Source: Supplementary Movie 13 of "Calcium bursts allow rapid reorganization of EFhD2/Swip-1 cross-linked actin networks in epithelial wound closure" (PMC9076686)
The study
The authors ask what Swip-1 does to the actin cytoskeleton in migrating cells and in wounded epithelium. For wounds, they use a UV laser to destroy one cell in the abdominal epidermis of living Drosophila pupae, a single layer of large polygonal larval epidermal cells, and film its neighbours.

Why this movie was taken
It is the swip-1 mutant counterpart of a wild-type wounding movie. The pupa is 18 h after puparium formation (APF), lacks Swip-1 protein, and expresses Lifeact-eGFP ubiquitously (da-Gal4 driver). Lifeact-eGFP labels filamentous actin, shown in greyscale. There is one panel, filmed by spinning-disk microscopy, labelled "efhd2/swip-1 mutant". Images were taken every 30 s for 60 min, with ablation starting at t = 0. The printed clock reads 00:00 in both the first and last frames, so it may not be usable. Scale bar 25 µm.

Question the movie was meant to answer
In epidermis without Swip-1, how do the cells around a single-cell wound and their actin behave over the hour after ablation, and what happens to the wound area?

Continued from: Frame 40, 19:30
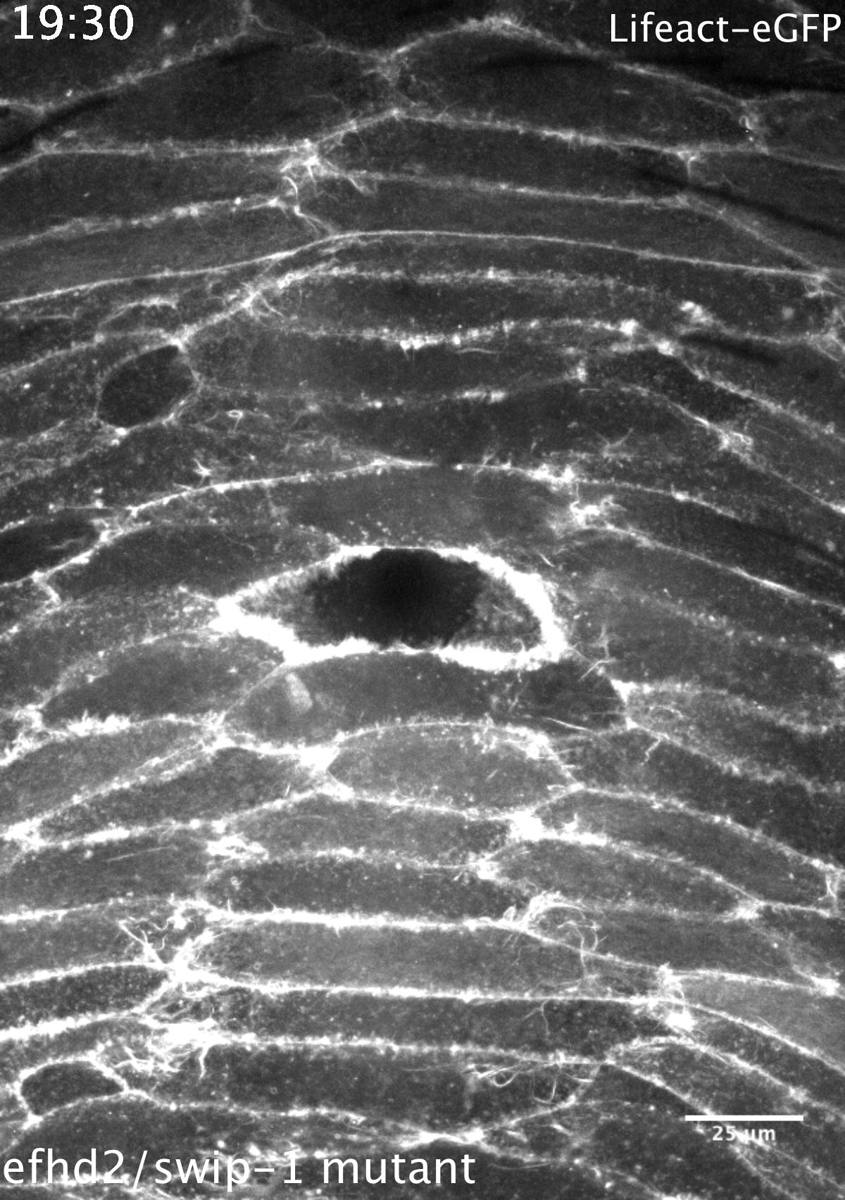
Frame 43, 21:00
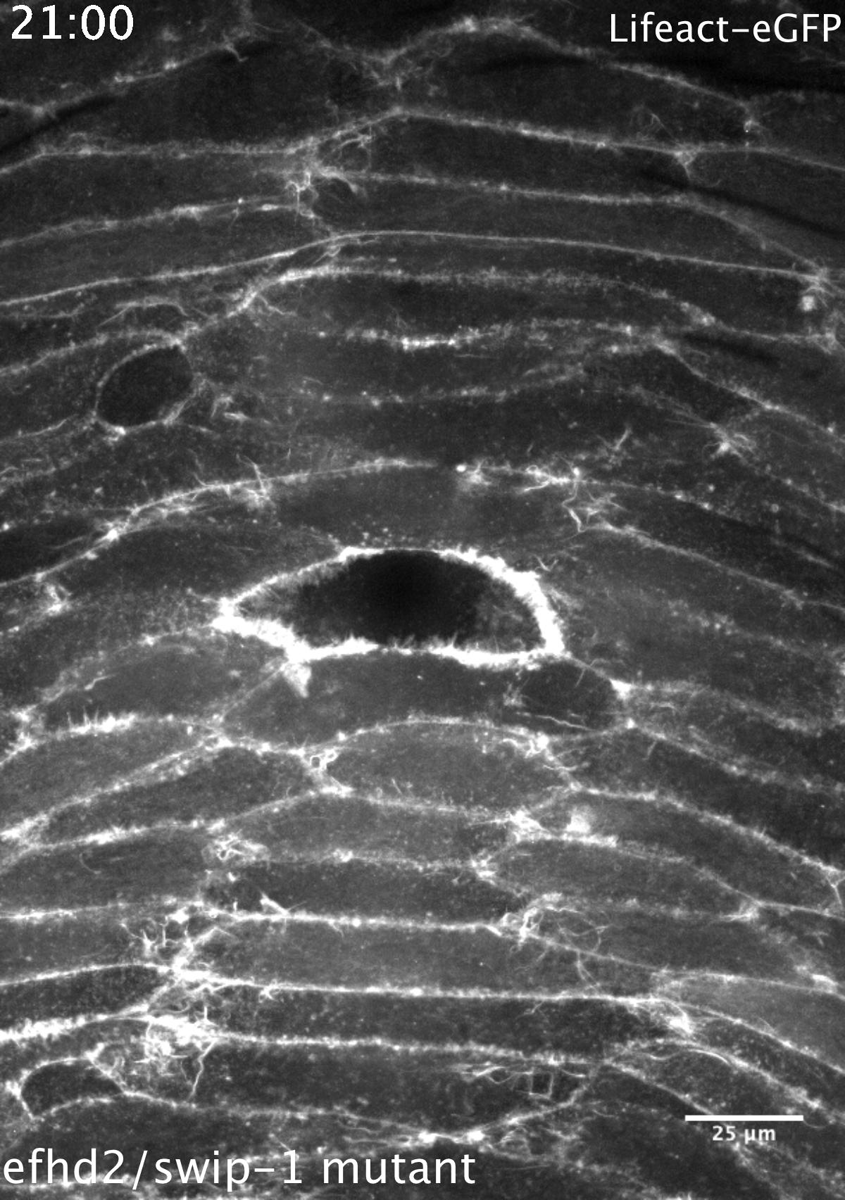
The rounded body below the wound has reached the margin. It advances about 4 µm in 90 s, brightens and ends as a wedge against the actin belt. Steady, directed travel at this speed strengthens the hemocyte reading, since pupal hemocytes are known to crawl to wounds, but a process of the neighbour itself is not excluded. A similar diffuse body appears near a cell corner several rows below, so other motile cells may lie under the epidermis.

The neighbours' belt thins along the upper left and lower left, while fine separate spikes become clearer along the lower edge. Protrusive bundles therefore persist or regrow there, partly contradicting the simple shift toward contraction suggested at 19:00. The outer outline still barely shrinks, although the dead cell's remnants recede further at both ends.

The brightness rise in the lower rows has reversed across whole cells, supporting a focus or brightness cause. Yet at some corners and borders, patches open into loops and spiky bundles, so mutant cells still remodel actin away from the wound.

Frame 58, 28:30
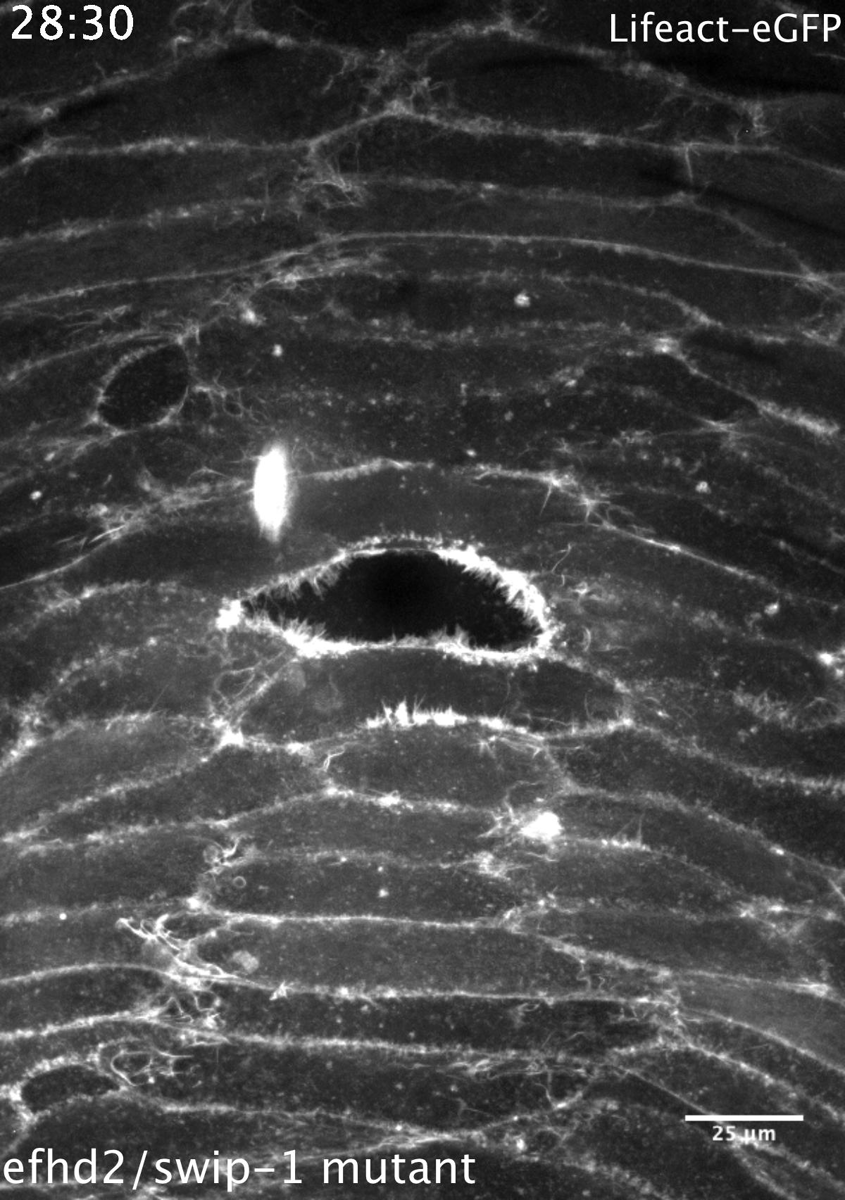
The neighbours still protrude but barely close the wound. Along the upper left margin their belt opens into a comb of long, separate spikes by 25:00, which persists, while much of the lower belt thins by 28:30. Actin is thus reorganised into bundles with little meshwork between them, and the outer outline loses only about 7% of its area over this interval. In the wild-type wound, the outline has by now fallen to about half its starting area, within a dense belt roughly 7 µm deep; here the belt stays under 4 µm. Weak crosslinking without Swip-1 would fit that difference. The dead cell's last remnants disappear.

From 23:30 a second actin front forms on the far border of the neighbour below, its spikes pointing toward the wound. The second-row cell probably protrudes over or under that neighbour, so polarised assembly reaches beyond the margin.

The wedge below the wound stalls and fades without entering, weakening the case for a hemocyte on course to the wound. A lobed, rounded body beside it hardly moves. Above the wound, a very bright body appears by 27:00 and stretches into a spindle about 20 µm long by 28:30, plausibly a hemocyte, though a dying or contracting cell is possible.

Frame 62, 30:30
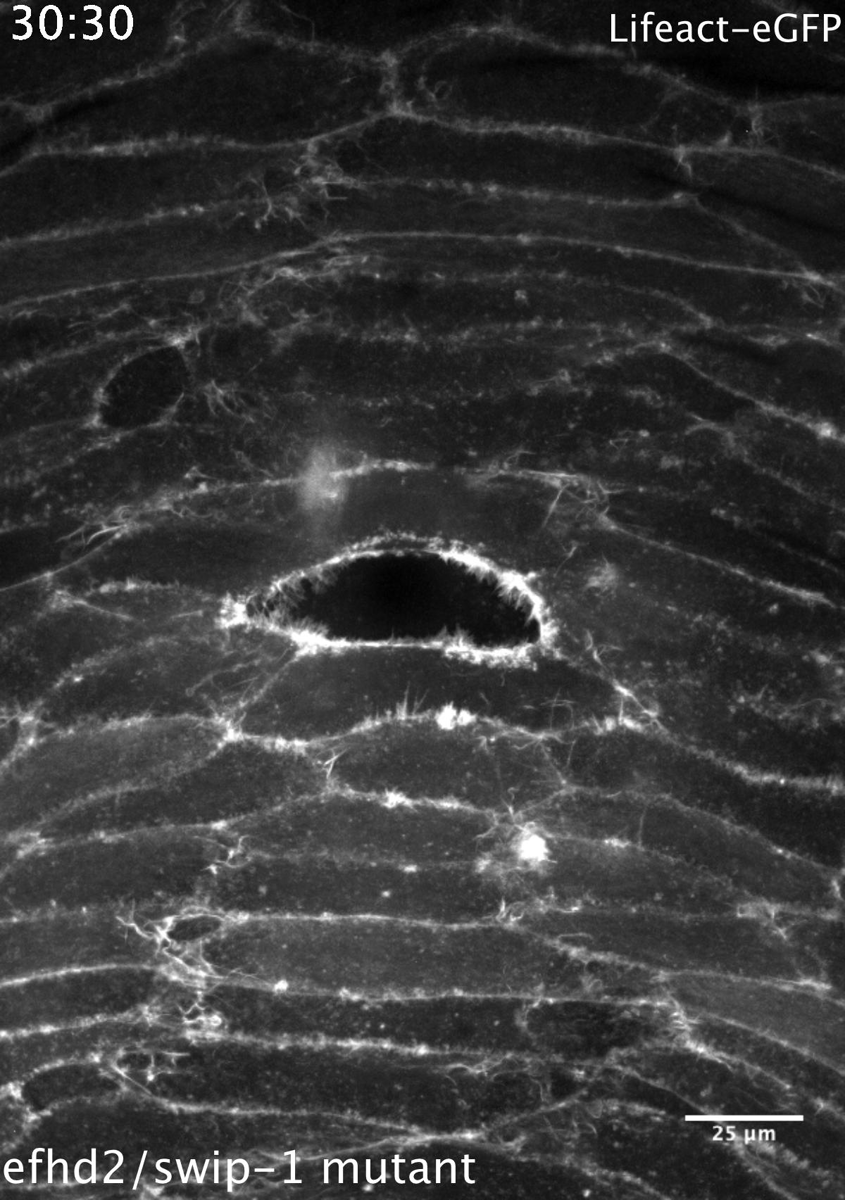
The neighbours are beginning to fill the wound's left corner while the rest of the margin waits. There the comb of inward spikes crowds together and strands cross between the facing edges, so the clear opening shortens by about 5 µm in two minutes. The outer outline loses only about 4% of its area, because the cell edges outside the comb hardly shift yet: protrusions reach across first. The centre of the lower edge stays thin and almost straight, and the thick upper-right belt slims slightly. Straightness hints at a taut cable, but that edge does not advance.

The second-row front is condensing. By 30:00 its comb has partly collapsed into a compact focus, leaving a few long, thin spikes. The meshwork between bundles is probably disassembling, as in parts of the wound margin.

The bright spindle above the wound travels about 10 µm sideways while blurring and fading, without deforming the epidermal border it crosses. This argues against a contracting epidermal cell and favours a motile cell, plausibly a hemocyte, leaving the focal plane; it is not heading for the wound.

Several rows below, curled corner bundles open into a small ring, so mutant cells continue remodelling actin away from the injury.

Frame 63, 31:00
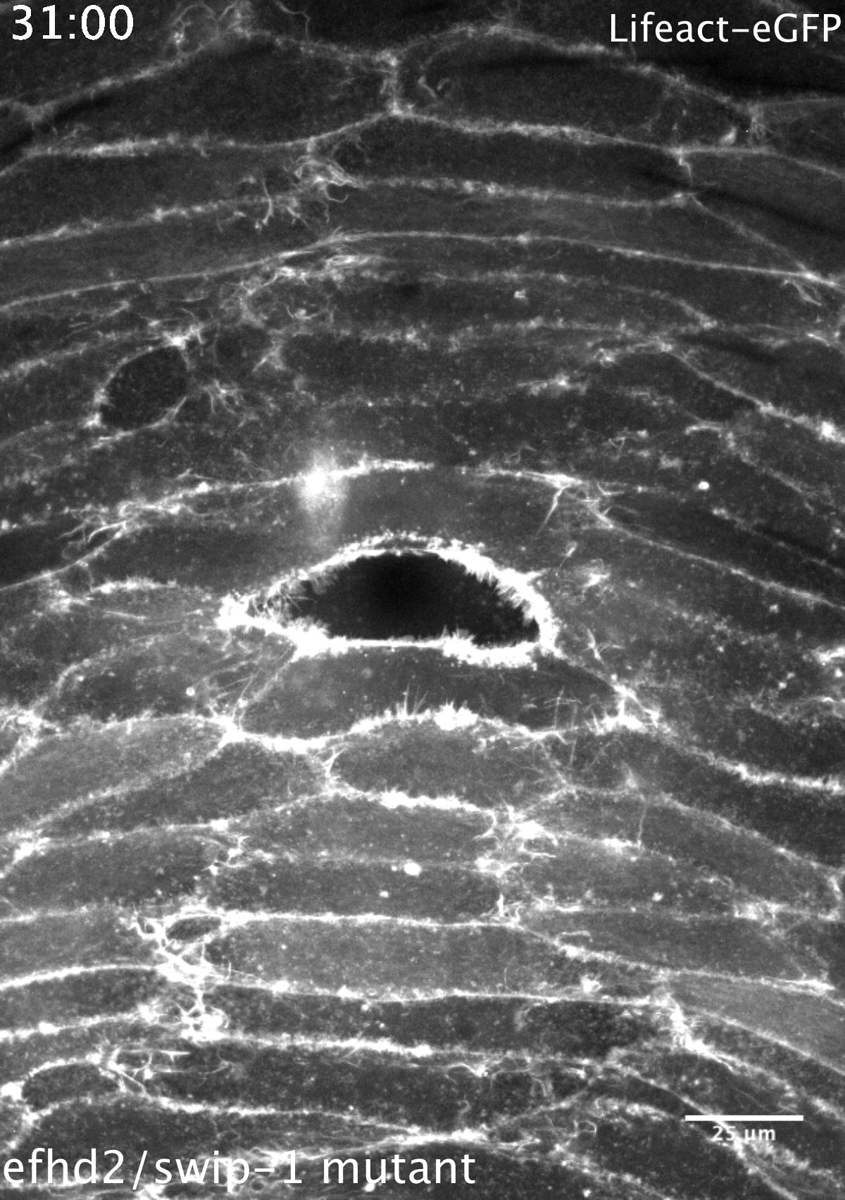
The neighbours are still holding the wound open: the outer outline, the straight centre of the lower edge and the comb of spikes at the left corner keep their places over these 30 s. Lifeact-eGFP rises everywhere at once, in cytoplasm as well as borders, so the thicker-looking belt and second-row front reflect a brightness or focus change rather than new actin assembly. The front's compact focus and its few long spikes otherwise persist.

One local change runs against that rise. At a cell corner three rows below the wound, a dense, rounded actin-rich mass disappears, leaving spread, spiky bundles where the cells meet. Probably the mass disassembled or opened out quickly, as other corner patches have done, though a hemocyte slipping out of focus would look similar. Either way, it produces no visible change at the wound.

The bright body above the wound has stopped its sideways travel and keeps a compact core at the epidermal border, so it has not left the focal plane as suggested at 30:30.

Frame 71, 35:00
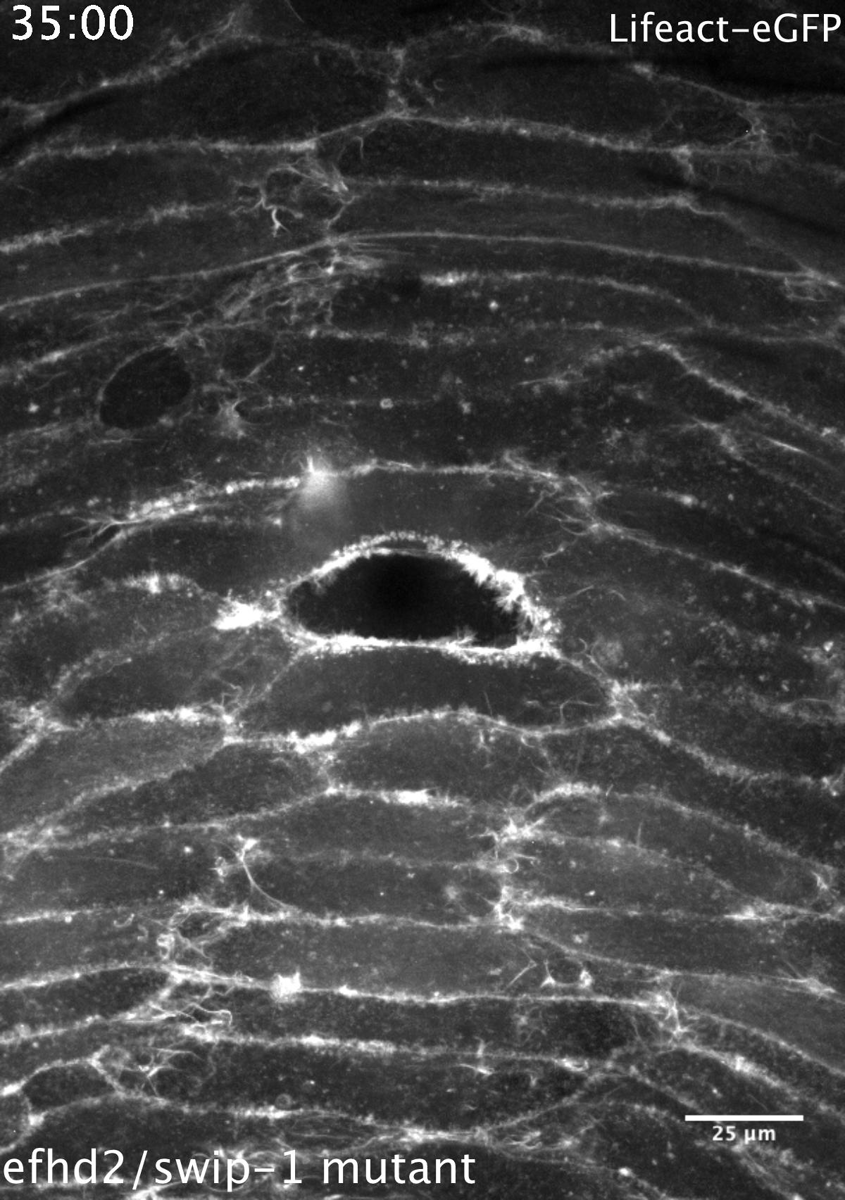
The neighbours are closing the wound at its corners, where their edges are closest, rather than by advancing all round. At the left corner, the facing combs of spikes gradually merge into a compact actin mass, which takes about 8 µm off the outer outline. By 34:30–35:00 the open gap has a rounded end to the right of that mass. Opposing protrusions probably engage and zip together there, although new junctions are not labelled. At the right end, ragged actin fills another 4 µm of the corner. Together these trim the clear opening by about a tenth. The arch and straight lower edge hardly advance. Mutant cells can therefore close part of the wound without Swip-1.

The second-row front loses its spikes and bright focus, leaving an ordinary border by 35:00. General dimming contributes, but the lost spikes suggest disassembly.

The bright body above the wound fades, then returns as a fan-shaped focus at the same border by 34:30. Recurring actin at that border, or a cell moving in depth, would fit, which weakens the case for a migrating hemocyte.

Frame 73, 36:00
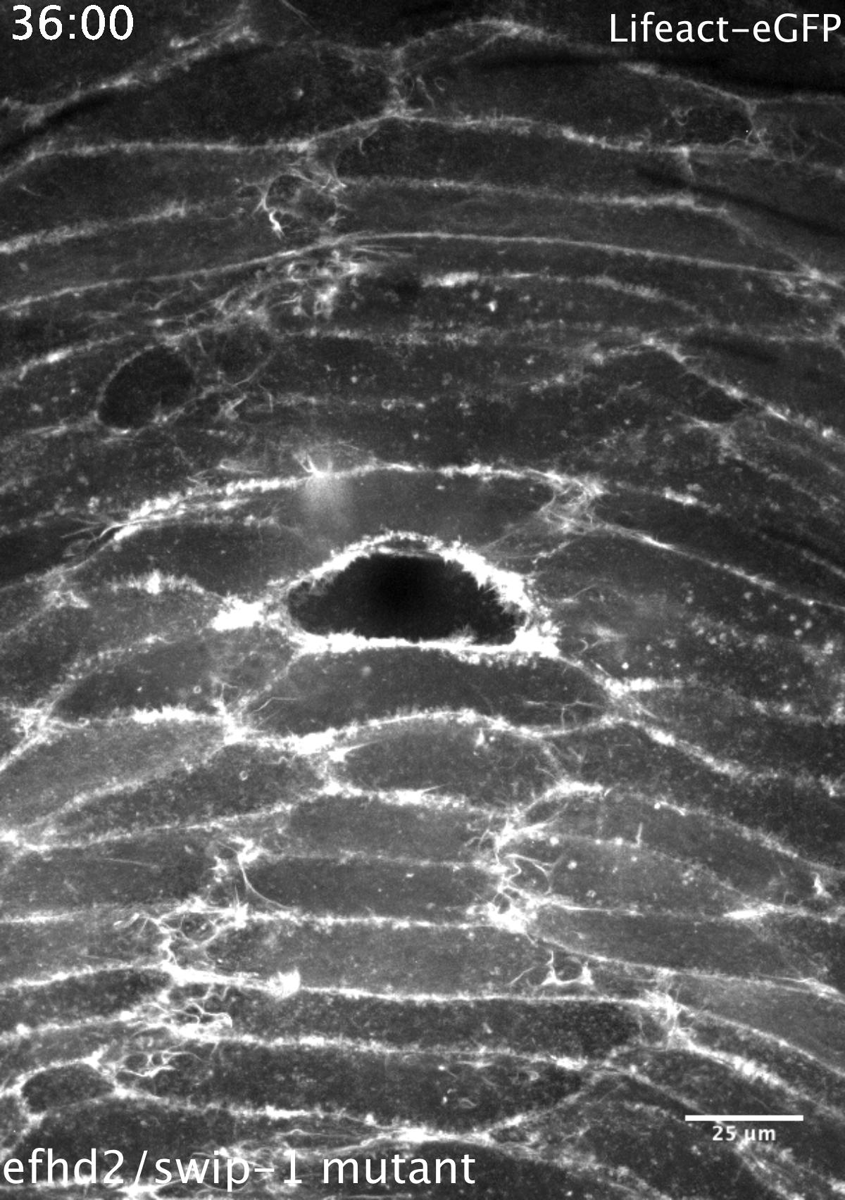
The neighbours hold the wound at nearly the same size over this minute, while actin keeps building where their edges meet at the right end. There, loose actin at the lower corner packs into a denser mass, and short spikes still point inward from the adjoining upper-right belt. This would fit the corner-first zipping suggested at 35:00, but the open gap has not measurably shortened, and the left corner mass holds its place. Lifeact-eGFP also brightens across whole cells, so the thicker-looking belt is not by itself evidence of new assembly.

Away from the wound, remodelling goes beyond that rise. At the far right corner of the neighbour above, fine strands gather into a denser tangle, and several rows below, a compact corner cluster opens into wide, curled loops. Mutant cells therefore still bundle and rearrange actin at multicellular corners, probably independently of closure.

The fan-shaped focus above the wound weakens against the general brightening, leaving a diffuse glow at the same border. Its identity remains unresolved.

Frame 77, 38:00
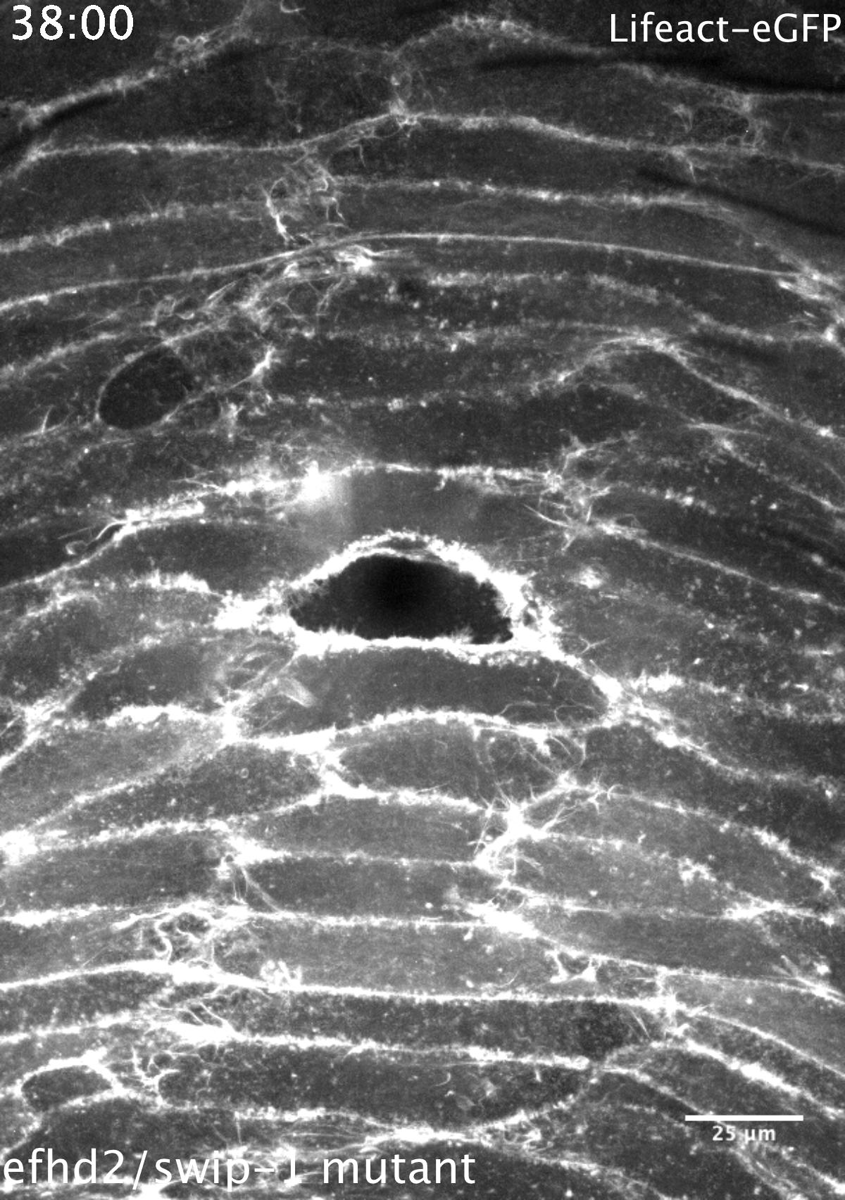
The neighbours press the closure forward only slightly, at the right end, where the packed corner actin takes perhaps 1–2 µm from the gap, mostly by 36:30. This weakly supports corner-first closure. The left corner mass, upper arch and straight lower edge hold their places, and short spikes still line the inner rim, so mutant cells keep protruding with little net gain.

The multicellular corner above and right of the wound instead loosens. Its dense tangle opens from 37:00, and by 38:00 separate, spiky bundles spread into the adjoining cells. Bundles probably splay as the meshwork holding them together turns over, but this does not visibly help closure.

On the border above the wound, the fan-shaped focus rebuilds into a compact mass, so its fading at 36:00 was temporary. Beside it, a mottled, rounded body about 10 µm across appears at 36:30 and is gone by 38:00. Its size fits a hemocyte passing through the focal plane, but a short-lived epidermal protrusion is also possible.

